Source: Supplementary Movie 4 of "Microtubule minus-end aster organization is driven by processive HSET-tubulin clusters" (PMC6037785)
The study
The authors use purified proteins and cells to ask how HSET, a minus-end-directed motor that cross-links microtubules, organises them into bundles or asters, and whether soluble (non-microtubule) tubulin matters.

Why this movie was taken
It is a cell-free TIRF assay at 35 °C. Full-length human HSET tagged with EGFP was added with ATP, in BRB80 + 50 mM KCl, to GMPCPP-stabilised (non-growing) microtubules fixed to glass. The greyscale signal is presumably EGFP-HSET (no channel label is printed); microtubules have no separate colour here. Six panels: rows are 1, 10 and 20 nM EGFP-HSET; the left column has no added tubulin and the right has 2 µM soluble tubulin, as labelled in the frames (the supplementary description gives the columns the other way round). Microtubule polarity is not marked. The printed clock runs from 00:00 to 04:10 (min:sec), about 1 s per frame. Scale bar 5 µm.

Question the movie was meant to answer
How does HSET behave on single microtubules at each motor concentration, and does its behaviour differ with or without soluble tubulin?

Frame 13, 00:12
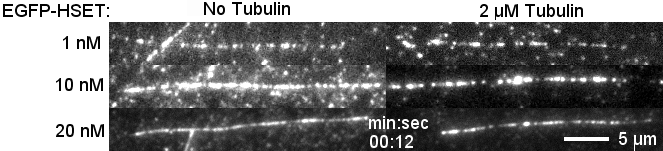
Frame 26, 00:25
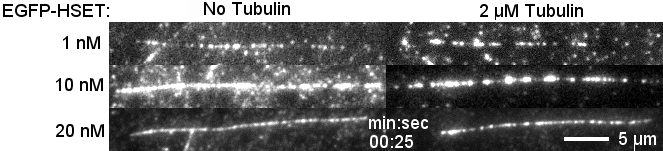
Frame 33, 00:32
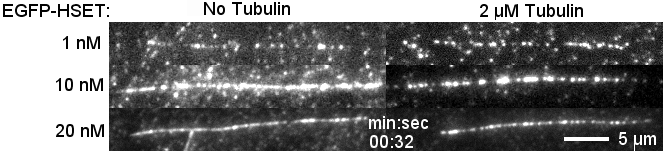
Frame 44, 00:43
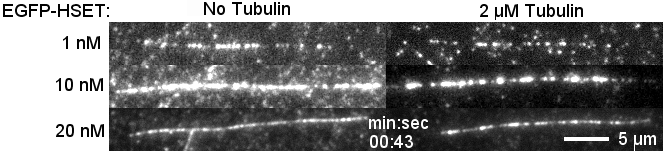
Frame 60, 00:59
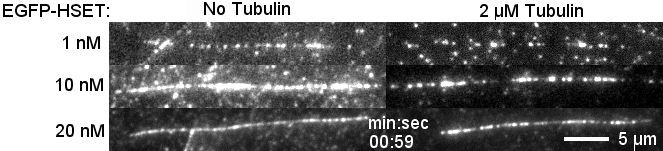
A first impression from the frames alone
HSET teams seem to arrive ready-made from solution and walk soon after landing. Seen: a very bright assembly appears within about 1 s at 00:07, then moves about 2 µm. A compact spot appears within 1 s at 02:35 on nearly empty lattice, then runs nearly 4 µm to 03:08 at 0.11-0.12 µm/s, the same heading as all other runs. Known: HSET alone mostly diffuses, and gathering motors promotes runs. Inference: with tubulin the mobile unit may assemble off the lattice, with tubulin bridging motor tails, rather than by motors meeting on the microtubule. The frames do not show tubulin in the clusters.

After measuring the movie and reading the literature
Motor clusters land ready-made, then walk
With loose tubulin present, one clear bright group of the motor HSET landed on a bare stretch of microtubule within about one second and walked at constant brightness, which fits groups formed in solution as the source paper already proposes, although many other runs did not start so abruptly.

HSET, a kinesin-14, mostly diffuses on a single microtubule unless several motors act together. The first reader saw two bright assemblies appear abruptly with soluble tubulin and then walk, and suggested that the walking unit is built off the lattice. Three decisive tests cannot be run on this movie: tubulin is not labelled, bright spots are clipped, and nothing was sized in solution.

Both named events are real (2 of 2), but only one is clean. At 02:35 a spot arrives in one frame on nearly bare lattice: the largest of 1,719 frame-to-frame changes there, and at least six times the median detected off-lattice spot. It walks 3.9 µm at about 0.11 µm/s (rescaled with the 45-px bar) without an upward trend in brightness for 25 frames. The 00:07 event adds a large saturated mass beside an accumulation that does not shrink in that frame; splitting or aggregation stays possible.

The general rule fails a count. Among automatically found leftward runs with a visible start, 17 of 31 at 10 nM and 6 of 17 at 20 nM start abruptly; the rest do not. The search yields false tracks on crowded lattice, so this neither proves growth on the microtubule nor supports a universal ready-made start. A dimmer run at frame 169 roughly doubles in brightness for several frames before falling back.

Other movies help partly. In Movie 5, seven of seven bright tubulin tracks chosen by eye begin abruptly and walk, yet HSET exceeds time-shifted controls in only two of six tested. In Movie 7, motors already clustered on quantum dots show the same kind of abrupt start (by eye). A directional excess appears at 10 and 20 nM with tubulin and not in the tubulin-free panels, though the 10 nM control is saturated.

Best explanation for the clean event: an HSET-tubulin cluster formed elsewhere, landed whole and walked (about 75%). Arrival, brightness and motion are seen. Tubulin content, tail bridging and minus-end heading are inferred from the paper's pulldown, intensities and tail-less control. Ultracentrifugation saw no cluster peak.

The idea is not new. The Discussion states that clusters likely form in solution because brightness did not rise over time. A later paper finds the same principle with IFT52/70. What remains is an illustration, not a finding.

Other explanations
1) Motors gather on the lattice. For: 14 of 31 and 11 of 17 non-abrupt starts and the transient brightening of the frame-169 run. Against for B: no precursor, bare lattice, one-frame onset. Assembly within one second is not excluded. About 10% for B; about 30% for the runs in general.
2) Non-specific aggregates land. They would look the same; the reviewers raised it. The authors' intensity, bleaching and centrifugation controls argue against it for their populations. About 12%, higher for giant event A.
3) Event A splits or hops from the neighbouring accumulation. Against: no loss there in that frame. For: the neighbour is clipped and shrinks from frame 13. About 25% for A; negligible for B.
4) Focus, splice or bleaching artefact. Against: local steps that persist and translate, no repeated frames. The lattice dims threefold, which cannot make an upward step. Under 3%.

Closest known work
PMC6037785 (source, opened): same system, same conclusion that clusters likely form in solution, with labelled tubulin. Left over: only the explicit landing step of two events, not a new claim.
PMC13265731 (opened): IFT52/70 binds HSET, raises the number of motors per particle and promotes processive runs. Same principle, different partner; it cites the source for tubulin.
PMC13159102 (not opened, search abstract only): HSET co-condenses with and carries CDK5RAP2.
PMC6198040 (not opened, search abstract only): HSET network organisation, not landings.

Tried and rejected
First crop missed the panel, redone. One tracking script failed. Motor counts dropped: panels are scaled differently, spots clip at 255, and off-lattice spots are a thresholded set, not proven single motors. Growth test on event A dropped (clipped). EGFP co-landing at the instant of tubulin landing in Movie 5 too noisy; track c left out of that test because of a static EGFP patch. The claim that runs in general start ready-made was rejected after the automatic start count. The same search also returns 11-14 abrupt 'starts' in the 1 nM panels with almost equal left and mirrored counts (14/12 and 18/17), so its abrupt fraction alone does not identify processive clusters.

